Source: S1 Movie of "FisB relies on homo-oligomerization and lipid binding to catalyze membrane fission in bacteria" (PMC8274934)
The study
When starved, Bacillus subtilis divides asymmetrically into a larger mother cell and a smaller forespore, and the mother cell membranes then engulf the forespore. FisB, a transmembrane protein made in the mother cell, is needed for the final membrane fission that releases the forespore into the mother cell cytoplasm. The authors ask how FisB is distributed in the cell during sporulation and what it needs to do its job.

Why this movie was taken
It is a representative cell from the time-lapse recordings used to track FisB signal. Strain BAM003 lacks normal fisB and makes FisB fused to monomeric GFP (mGFP-FisB) at native level; grey-white signal is mGFP-FisB, the only channel shown. One live cell, cropped from a larger field, about 2.5 h after the nutrient downshift that starts sporulation. Wide-field fluorescence, focused on the bottom surface of the cell, one image per second, 242 frames (about 4 min). No clock is printed. Scale bar 1 µm.

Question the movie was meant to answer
How is FisB signal distributed in the cell at this stage, and does that distribution change over time?

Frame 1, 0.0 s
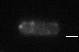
This sporulating *B. subtilis* cell appears to have FisB spread thinly through its mother cell membranes, with a few local accumulations. FisB is made in the mother cell, anchored by one transmembrane segment with most of the protein facing the space outside the membrane. It can probably diffuse from the mother cell's outer membrane into the part wrapping the forespore, because the two stay continuous until fission. As engulfment ends, the leading membrane edge closes to a small neck near the forespore-side cell pole, and cutting that neck frees the forespore into the mother cell cytoplasm.

Here mGFP-FisB gives a dim haze over the whole cell, about 3 µm long. The haze is somewhat stronger in the last 1.2 µm at one end, which is probably the forespore, where engulfing and outer membranes overlap. The brightest spot sits at that end's pole, where the neck would form; a weaker patch lies on the flank near the presumed forespore–mother cell boundary, and fainter ones elsewhere. With no membrane dye, one frame cannot show whether engulfment is complete or fission has occurred. The recording will test whether these clusters move, exchange or grow, and whether the polar one stays put.

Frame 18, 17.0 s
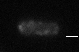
FisB is redistributing within the mother cell membranes over seconds, while some of it stays concentrated at the forespore-side pole. The flank patch near the presumed forespore boundary holds its place for about 8 s, then spreads into a faint, broad haze. On the opposite flank, a weak cluster leaves the boundary region at about 6 s and moves some 0.5 µm along the mother cell by 17 s. There it lies beside another cluster that hardly moves, and the two make a patchy band nearly 1 µm long. The band therefore seems to come partly from a travelling cluster, not only from FisB gathering on the spot. Single molecules probably move too fast to follow at one image per second and blur into the haze. Faint FisB also shows along the opposite pole by 12 s.

The polar accumulation behaves differently: it smears along the pole around 6 s and shifts slightly, but never leaves. It dims by about as much as the whole cell, which is probably bleaching, so there is no sign of net FisB recruitment or loss yet. This fits partial confinement at the pole, though 17 s cannot establish a stable anchor.

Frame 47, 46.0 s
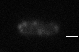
FisB is still spread among several small mobile clusters, with no sign of it gathering into one fission-site focus. In the mother cell, the travelling cluster slows by 22 s and is again distinct from its neighbour, about 0.8 µm away; both weaken unevenly, and by 46 s a diffuse patch lies close to mid-cell with a fainter cluster beyond it. Near the presumed forespore boundary, a cluster sharpens at 32 s, blurs, then returns by 41 s. Changes of a few tenths of a micrometre over several seconds fit slow, undirected diffusion, although clusters could also merge, disperse or cross the focal plane.

The forespore-side pole keeps FisB throughout, but as a changing group: a second cluster becomes distinct on its shoulder by 41 s, and a faint third appears by 46 s. The accumulation already present at the opposite pole becomes clearer and wanders along it, from one shoulder at 20 s to the other by 24 s and back toward the tip by 36 s. It has roughly half the contrast of the forespore-side cluster. Enrichment at both ends weakens the earlier case for confinement specific to the forespore pole; edge-on membrane may add brightness there. The haze is dimmer, probably from bleaching.

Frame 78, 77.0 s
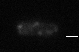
FisB at the forespore-side pole goes from several clusters to one, while the rest of the protein stays dispersed among others. The polar and shoulder clusters are separate at 56 s. The shoulder cluster then slides about 0.4 µm toward the pole within some 6 s, leaving a single elongated accumulation at 62 s that is compact by 77 s. This path suggests that the two met and merged. The merged cluster has only slightly more contrast than the polar one alone had, so some FisB probably dispersed or lies out of focus, and this is not evidence of net recruitment to a fission site.

FisB near the presumed forespore boundary blurs and lies farther in from the flank by 56 s. By 72 s a cluster is back at the flank about 0.3 µm farther into the mother cell, joined to an oblique streak, probably through slow diffusion or exchange among clusters. The mid-cell cluster stays within about 0.2 µm throughout, so persistence is not unique to the forespore pole. A second mother cell cluster, about 0.7 µm nearer the opposite pole, also persists but is more diffuse. The opposite pole keeps a weak cluster near its tip to 77 s, so both ends still hold FisB, unequally.

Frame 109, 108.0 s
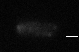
FisB's clusters near mid-cell are being lost, while another mother cell cluster drifts toward the opposite pole and the forespore-side pole still holds the protein. The cluster near the presumed forespore boundary stays at the flank, becomes compact again at 92 s, then fades into the haze by 103 s. The mid-cell cluster lasts to about 90 s, then gives way to faint signal along the flank. The cluster nearer the opposite pole is a different one: it can be followed from 82 s as it moves about 0.3 µm along the flank by 108 s, becoming the clearest mother cell cluster once its neighbours fade. Its continuous path shows a small FisB assembly keeping its identity while it diffuses slowly.

The polar accumulation shifts by no more than about 0.2 µm, but loses more contrast than bleaching of the whole cell explains. From about 86 s FisB also spreads over the adjoining forespore end, so part of it has probably loosened from the pole, with no sign of net recruitment. The pole has outlasted the mid-cell cluster, but a weak cluster persists at the opposite pole too, so this adds little to the case for preferential retention. Bleaching probably hides the dimmest clusters, so their disappearance need not mean disassembly.

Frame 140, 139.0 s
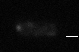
FisB concentrates into a tight focus at the forespore-side pole late in this interval, after first thinning there. The polar accumulation weakens to about 120 s, recovers slowly, then sharpens within a few seconds to 139 s, staying within about 0.2 µm. Its excess over the surrounding forespore haze is then about twice that at 108 s, although the whole cell has lost some 15% of its signal. Bleaching cannot brighten a cluster, and the cell outline does not sharpen with it, which argues against a large focus change, though not a small one. The forespore half keeps about the same share of the cell's signal while its haze thins, so the added FisB probably came from nearby membrane and not from the mother cell. One brief brightening does not establish lasting recruitment or fission.

Near the presumed forespore boundary, a cluster condenses from the haze by about 120 s, is clearest at 129 s and is diffuse again by 139 s. It lies about 0.5 µm nearer the forespore pole than the one lost at 103 s, so it need not be the same cluster returning. The mother cell cluster moves on along the flank by about 0.3 µm, reaching the shoulder of the opposite pole by about 130 s, where it is compact at 134 s and then broadens. A diffuse flank band behind it at 124 s is separate FisB.

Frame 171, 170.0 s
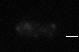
FisB's tight focus at the forespore-side pole proves transient, because much of the protein moves away along the membrane. The focus keeps its place, slowly losing contrast, to about 154 s. From 156 s FisB appears just beside the pole and advances along the flank, about 0.4 µm out by 158 s and 0.7 µm by 170 s, when it forms a broad patch over the presumed forespore. A smaller cluster stays at the pole. Signal over the middle of the forespore rises as the polar signal falls, and the forespore half keeps about the same share of the cell's total, so this is redistribution, not only bleaching. The patch probably also takes in the flank cluster, distinct at 144 s, which moves toward it and blurs by 160 s. Its breadth also fits clusters on membrane out of focus.

At the opposite pole, the cluster that arrived from the flank travels about 0.6 µm from one shoulder to the other, mostly between 148 and 165 s. Its path is continuous, so it is probably one assembly. Its steps imply a diffusion coefficient of about 0.001–0.003 µm²/s, far below the 0.5–0.8 µm²/s of a freely mobile two-helix membrane protein in this species and within the range of its nearly static population (PMC6120080).

The 139 s brightening was therefore not lasting recruitment, and the case for preferential retention at the forespore pole weakens again.

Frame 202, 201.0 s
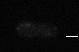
FisB builds up again at the forespore-side pole around the cluster that remained there, so the fading before 170 s was not a permanent loss. The cluster is clear again by 175 s and stays within about 0.2 µm until 196 s, then is weak by 201 s. Meanwhile the broad patch over the presumed forespore dims and, from 191 s, draws in toward the flank, becoming a short band by 201 s. FisB may have exchanged between the patch and the pole, or polar clusters may have moved back into focus. Either way, the pole seems to be a place FisB repeatedly occupies, which modestly restores the case for preferential retention there, still without net accumulation.

At the opposite pole, the cluster drifts about 0.2 µm inward along the shoulder by about 180 s, then returns and is compact again at 184–188 s. It broadens from 190 s and is lost in the haze at 196 s; only a faint spot remains at 201 s. A FisB cluster can thus stay near this pole for about 25 s with no fission neck expected there. Mother cell FisB is now mostly diffuse, with weak patches along the flanks. Bleaching leaves too little signal to tell dispersal from dim clusters.

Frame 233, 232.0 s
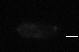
FisB keeps redistributing among small clusters, and by 232 s the most compact one is at the pole opposite the presumed forespore. There the faint spot is lost in the haze by 206 s; a cluster returns at nearly the same position by 226 s and stands out despite bleaching to 232 s. FisB has probably gathered there or come back into focus. Bleaching has therefore not hidden all compact clusters.

The forespore-side pole is nearly empty of clustered FisB at about 203–205 s, then holds a modest cluster from about 208 s. That cluster matches or exceeds the far-pole one until 230 s and fades to a trace over the last two seconds, so the reversal between the poles is very recent. FisB along the adjacent flank spreads into a longer band, and a diffuse patch persists near mid-cell on the other flank from 211 s. It is probably a separate group from the fading mother cell patch about 0.8 µm away.

FisB's repeated clustering at both poles weakens the case for retention unique to the forespore pole. The forespore end is itself inferred, but neither pole has steadily accumulated FisB, so this cell most likely shows mobile clusters before any stable fission-site assembly.

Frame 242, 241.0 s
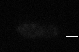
FisB stays mobile to the end of the recording, and the focus at the pole opposite the presumed forespore proves as transient as the others. That cluster slides along the pole by about 0.35 µm between 233 and 238 s, fades after 235 s, and leaves only a faint arc by 241 s. The continuous path supports one drifting assembly better than handover between clusters. A single short slide gives only a loose diffusion coefficient, from a few thousandths to about 0.01 µm²/s.

Near the presumed forespore boundary, the flank band gives way to a compact cluster from 234 s, which stays within about 0.1 µm and is still faintly visible at 241 s, with a second weak spot nearer the pole. The mid-cell patch tightens only briefly, at 233–236 s. The forespore-side pole shows little beyond a weak spot at 235 s.

FisB is known to oligomerize in the neck where fission occurs (PMC12778047). In another recording from the same study, at about 3 h, one polar focus many times brighter than the surrounding membrane keeps its place for half a minute. Over four minutes this cell builds no such lasting focus, so it was probably still before that stage, though bleaching could hide slow recruitment.

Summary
FisB is made in the mother cell and anchored in its membranes. While the outer and engulfing membranes remain continuous, it can probably diffuse between them and reach the neck that must be cut to free the forespore. Here mGFP-FisB forms a membrane haze with several small, changing clusters. At 0 s the brightest sits at the presumed forespore pole; by 46 s clusters occupy both poles, the flank near the presumed forespore boundary and the mother cell. A shoulder cluster slides into the polar one between 56 and 62 s, probably merging. One mother cell cluster can be followed from about 82 s along the flank to the opposite pole, around it by 165 s, and until about 193 s. FisB tightens into a forespore-pole focus at 139–140 s, but from 156 s much of it moves about 0.7 µm along the forespore flank. A polar cluster builds again at 175–196 s and 208–230 s. A focus at the opposite pole slides and fades at 233–241 s. Slow cluster diffusion, merging and dispersal explain this best, though focus changes could contribute. Total signal falls by about three quarters, probably mostly by bleaching. Neither pole accumulates FisB steadily, and fission cannot be seen.

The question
FisB is distributed as a haze over the cell plus several dim clusters, and this pattern changes within seconds. The 0 and 46 s frames show the dispersed clusters best; 82–165 s shows one cluster travelling from the mother cell flank around the far pole; 139–170 s shows a polar focus forming and then leaving along the membrane. The long track gives a diffusion coefficient of roughly 0.001 µm²/s, with faster short stretches. The mid-cell cluster at 46–90 s is nearly still, so mobility differs between clusters. The movie answers clearly that FisB is dispersed and that its pattern changes. It answers only partly how: bleaching, projection of a curved surface and whole-cell drift of about 0.2 µm limit cluster tracking, and late frames (201, 241 s) are nearly featureless. Focus is on the cell bottom, so a neck at mid-height of the pole would be blurred. With no membrane marker, the forespore's position and engulfment stage are inferred. Later recruitment to a fission site is not shown.

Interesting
1. FisB repeatedly occupies both poles, and one cluster stayed near the far pole for tens of seconds after arriving from the flank. Almost 20% of membrane proteins surveyed in this species are polar (PMC6120080), so polar membrane or wall might briefly retain FisB without any neck; edge-on membrane may also simply make it brighter. Confidence is low. Drift-corrected 3D tracking in many cells, compared with an unrelated membrane protein, would measure true polar dwell times.

2. Clusters may merge and come apart, as at 56–62 s and 139–170 s. In the second case the forespore half keeps about the same share of the cell's signal while the polar focus grows and then empties, which favours local exchange over import from the mother cell. If so, weak, reversible FisB self-association could let small assemblies roam until something at the neck captures them. Confidence is moderate for the redistribution and low for the self-association. Calibrated brightness in TIRF, two-colour FisB and oligomerization mutants would test this.

3. The haze is about 1.5 times stronger over the presumed forespore end at 0 s and still about 1.4 times near the end. FisB may already be in the engulfing membrane, adding to signal from the outer one. Confidence is moderate that the asymmetry is real, low on its cause. A membrane dye with a forespore marker, plus photobleaching of one region to follow exchange, would test it.

